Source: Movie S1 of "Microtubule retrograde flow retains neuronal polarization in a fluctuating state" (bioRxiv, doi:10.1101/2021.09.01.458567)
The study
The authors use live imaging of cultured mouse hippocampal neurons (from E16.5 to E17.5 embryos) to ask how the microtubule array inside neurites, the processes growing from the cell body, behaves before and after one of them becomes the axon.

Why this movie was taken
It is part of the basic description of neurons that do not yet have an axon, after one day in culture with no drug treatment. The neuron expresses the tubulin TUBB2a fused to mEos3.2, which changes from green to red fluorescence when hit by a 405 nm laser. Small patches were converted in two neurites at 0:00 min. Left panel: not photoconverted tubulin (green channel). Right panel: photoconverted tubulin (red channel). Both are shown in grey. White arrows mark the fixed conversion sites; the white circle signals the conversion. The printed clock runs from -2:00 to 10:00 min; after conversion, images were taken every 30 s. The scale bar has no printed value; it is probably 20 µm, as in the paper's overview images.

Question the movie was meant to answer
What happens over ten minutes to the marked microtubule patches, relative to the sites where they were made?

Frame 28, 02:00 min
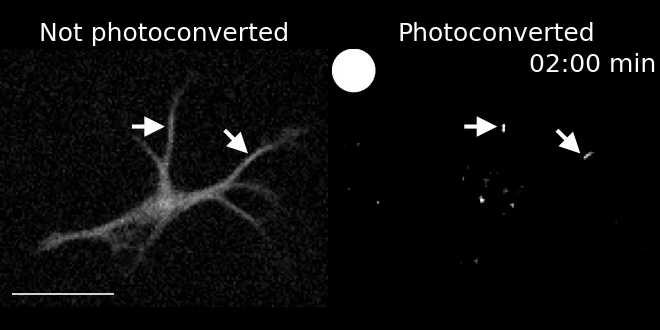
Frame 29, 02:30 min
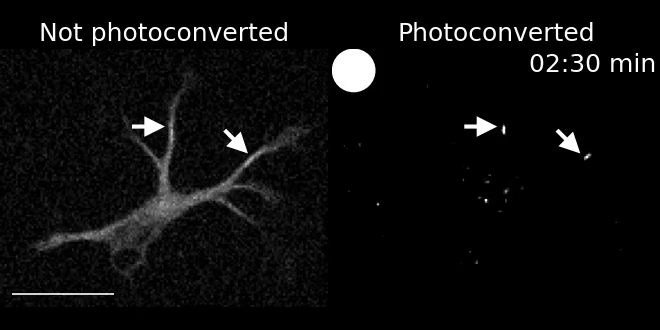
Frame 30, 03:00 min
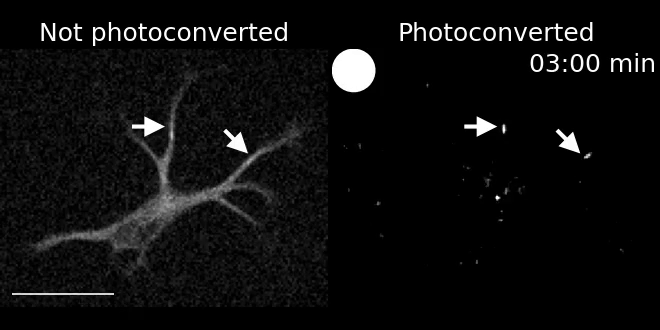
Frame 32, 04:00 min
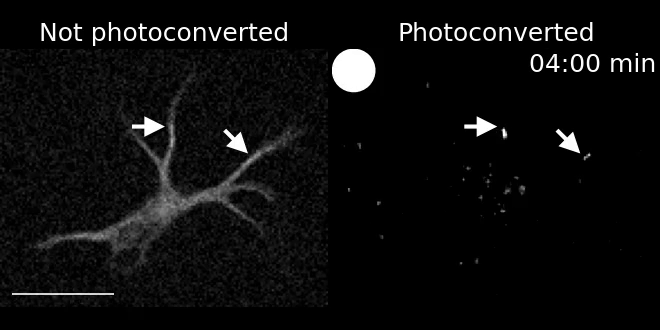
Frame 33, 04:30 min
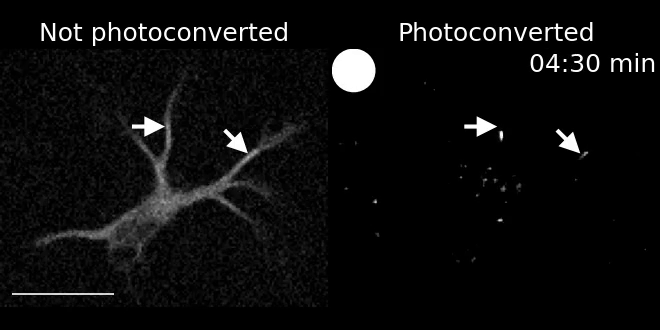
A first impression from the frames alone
The splayed distal tubulin reaches back toward the arrow as the marked patch leaves, then consolidates into a thin shaft. Seen: from 0:30 to 3:00 a narrow, bright shaft continues past the arrow and ends in a separate fan. At 4:30 to 8:00 a broader, dimmer stretch begins almost at the arrow, and at 9:00 to 10:00 the distal process is narrow with no fan. The broad-to-narrow boundary therefore seems to move inward about when the marked polymer starts to slide. Inference: the neck of the bundle flows inward with the array, loosely packed microtubules from the growth cone follow it, and they are later bundled or lost. If so, the shape of unmarked tubulin can report flow without photoconversion.

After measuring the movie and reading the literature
Tubulin boundary shifts inward; cause unresolved
In one of two marked neurites of one neuron, the narrow-to-wide tubulin boundary shifted about 2 µm towards the cell body when the marked patch began to slide, but only about half as far as the patch, and the marking laser seems also to have brightened the supposedly unmarked tubulin, so this cannot be read as a report of flow.

The deciding test is missing: no membrane or volume marker follows this neurite, and none of the five other movies opened could test the effect. What follows rests on one neuron and one usable recording.

A young neurite ends in a growth cone where packed microtubules fan out. The first reader saw the narrow-to-wide boundary retreat as the marked patch left, and proposed that the neck travels with microtubule flow, so unmarked tubulin could report it.

Seen. After correcting a 3-4 px field jump, the patch is stationary until about 4:15 and then slides from about 47 to 20 px. The fitted width boundary lies near 55 px until 4:30 and near 45 px from 6:30, about 2 µm closer to the soma if the bar is 20 µm. Proximal width is constant, against general defocus. Two of three width metrics correlate with the patch; frame errors are 4-5 px. The pre-flash boundary, 50 ± 5 px, cannot be told from either state. At 6:30-8:00 the stretch just past the arrow is wider than before the flash (FWHM 8.5 v 6.3 px), which supports a real change.

For flow: matching onset and correlated first differences in one metric. Against: the boundary covers about half the patch's distance, distal texture does not clearly move, and in the second neurite the patch slides 23 px with no width boundary following (r = -0.04), though width contrast there is small. The fan thins at about the same time as the slide, so growth cone narrowing fits equally well. Cause: untested.

A separate caution concerns the channel. At 0:30 green rises most at both laser sites. In the second neurite the gain is local, 1.9-2.6x against 1.0-1.2x on either side, and follows the patch (r = 0.96). In the branched neurite it is less clean: other stretches also brightened, the faint far fan by 3.1x, and the distal edge of the excess does not follow the patch (r = 0.32). Part of the bright shaft past the arrow is probably laser-made; recovery of dark mEos3.2 is inferred, not tested. A mark on a static neurite does not reproduce the width shift: 54 to 52 px or 47 to 46 px simulated, 55 to 45 observed.

The preprint shows this cell's green channel only before conversion (Fig. 1C) and uses green kymographs for length (Fig. S2C). Figs 2-4, S3-S5 and the supplementary PDF were not opened. Network flow is established in PMC9635824 and PMC9635826. What remains is a small inward shift in 1 of 2 neurites, and a warning that green beside a 405 nm spot may not be unmarked.

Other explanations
Causes of the width shift:
A. The neck flows inward with the array (first reader), about 0.25. For: onset 4.5 v 4.25 min; 2 of 3 width metrics correlate in level and one in first difference. Against: it moves 10-13 px against 24-28 px, so the gap grows from about 9 to about 20-25 px; the third metric does not correlate; distal texture shows 0 to -2 px during the slide (s 60-95 shows -1 px before it as well), against -3 px at lag 1 for proximal green and the red patch; the second neurite's patch slid 23 px with no width boundary following (r = -0.04). The last two nulls are weak: distal texture changes shape, and the second neurite has little width contrast (about 5 v 6 px).
B. Growth cone narrowing without coupled flow, about 0.4. For: the fan thins and leaves thin processes. Against: the model-free thinning coincides with the slide rather than preceding it, so timing does not separate B from A; no volume marker.
C. Local tip defocus, about 0.15. Against: constant proximal width; the tip itself is unchecked.
D. Stage drift, about 0.05: exaggerates the arrow-relative change at 4:00-4:30, but the shift survives registration.
E. Fit noise plus the laser mark, about 0.15: per-frame SD 4-5 px and results depend on the metric; against, the simulations in a check.

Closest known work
Nearest opened: PMC9635824 (keyword passages), the published version of the source. Same: array-wide retrograde flow by photoconverted patches, neurite length from the green channel, discussion of myosin II contractility in shaft or growth cone. Differs: no boundary of unmarked tubulin in the passages returned.
PMC9635826 (opened, keyword passages): photoactivated tubulin and TRIM46 patches show the network moving as a whole, mostly retrogradely, in stage 2 neurites. So flow seen through a label other than photomarked tubulin is already known; bundle width is not discussed in the passages returned.
Left as new: only that in 1 of 2 neurites a width boundary shifted about 2 µm at slide onset, and that local green intensity rose at both laser sites.
Not opened, abstracts only: PMC4805541 (actin waves transiently widen the neurite shaft); PMC5544698 and PMC3823856 (bulk forward microtubule translocation); PMC3705140 (growth cone collapse modes); PMC5618567 (photoswitching of an mEos3.1 variant). Burnette et al. 2008 was seen only in a reference list; by its title it concerns myosin II and microtubule bundling in the growth cone neck. No paper on 405 nm recovery of green mEos3.2 was opened.

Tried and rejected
Loop repeats as replication: rejected, the same 21 images replay. Arrow-relative positions: rejected because of the field jump. First red-patch track: contaminated by the arrow overlay, redone with it masked. Fan thinning before the slide: not kept, the model-free width does not show it. Laser mark as sole cause of the width shift: not supported by simulation. Movie S3 as a test of green brightening: unusable, both sites read 255 before and after. Distal texture correlation: no clear inward motion, weak null. Reading PMC4805541 failed because calls ran out.

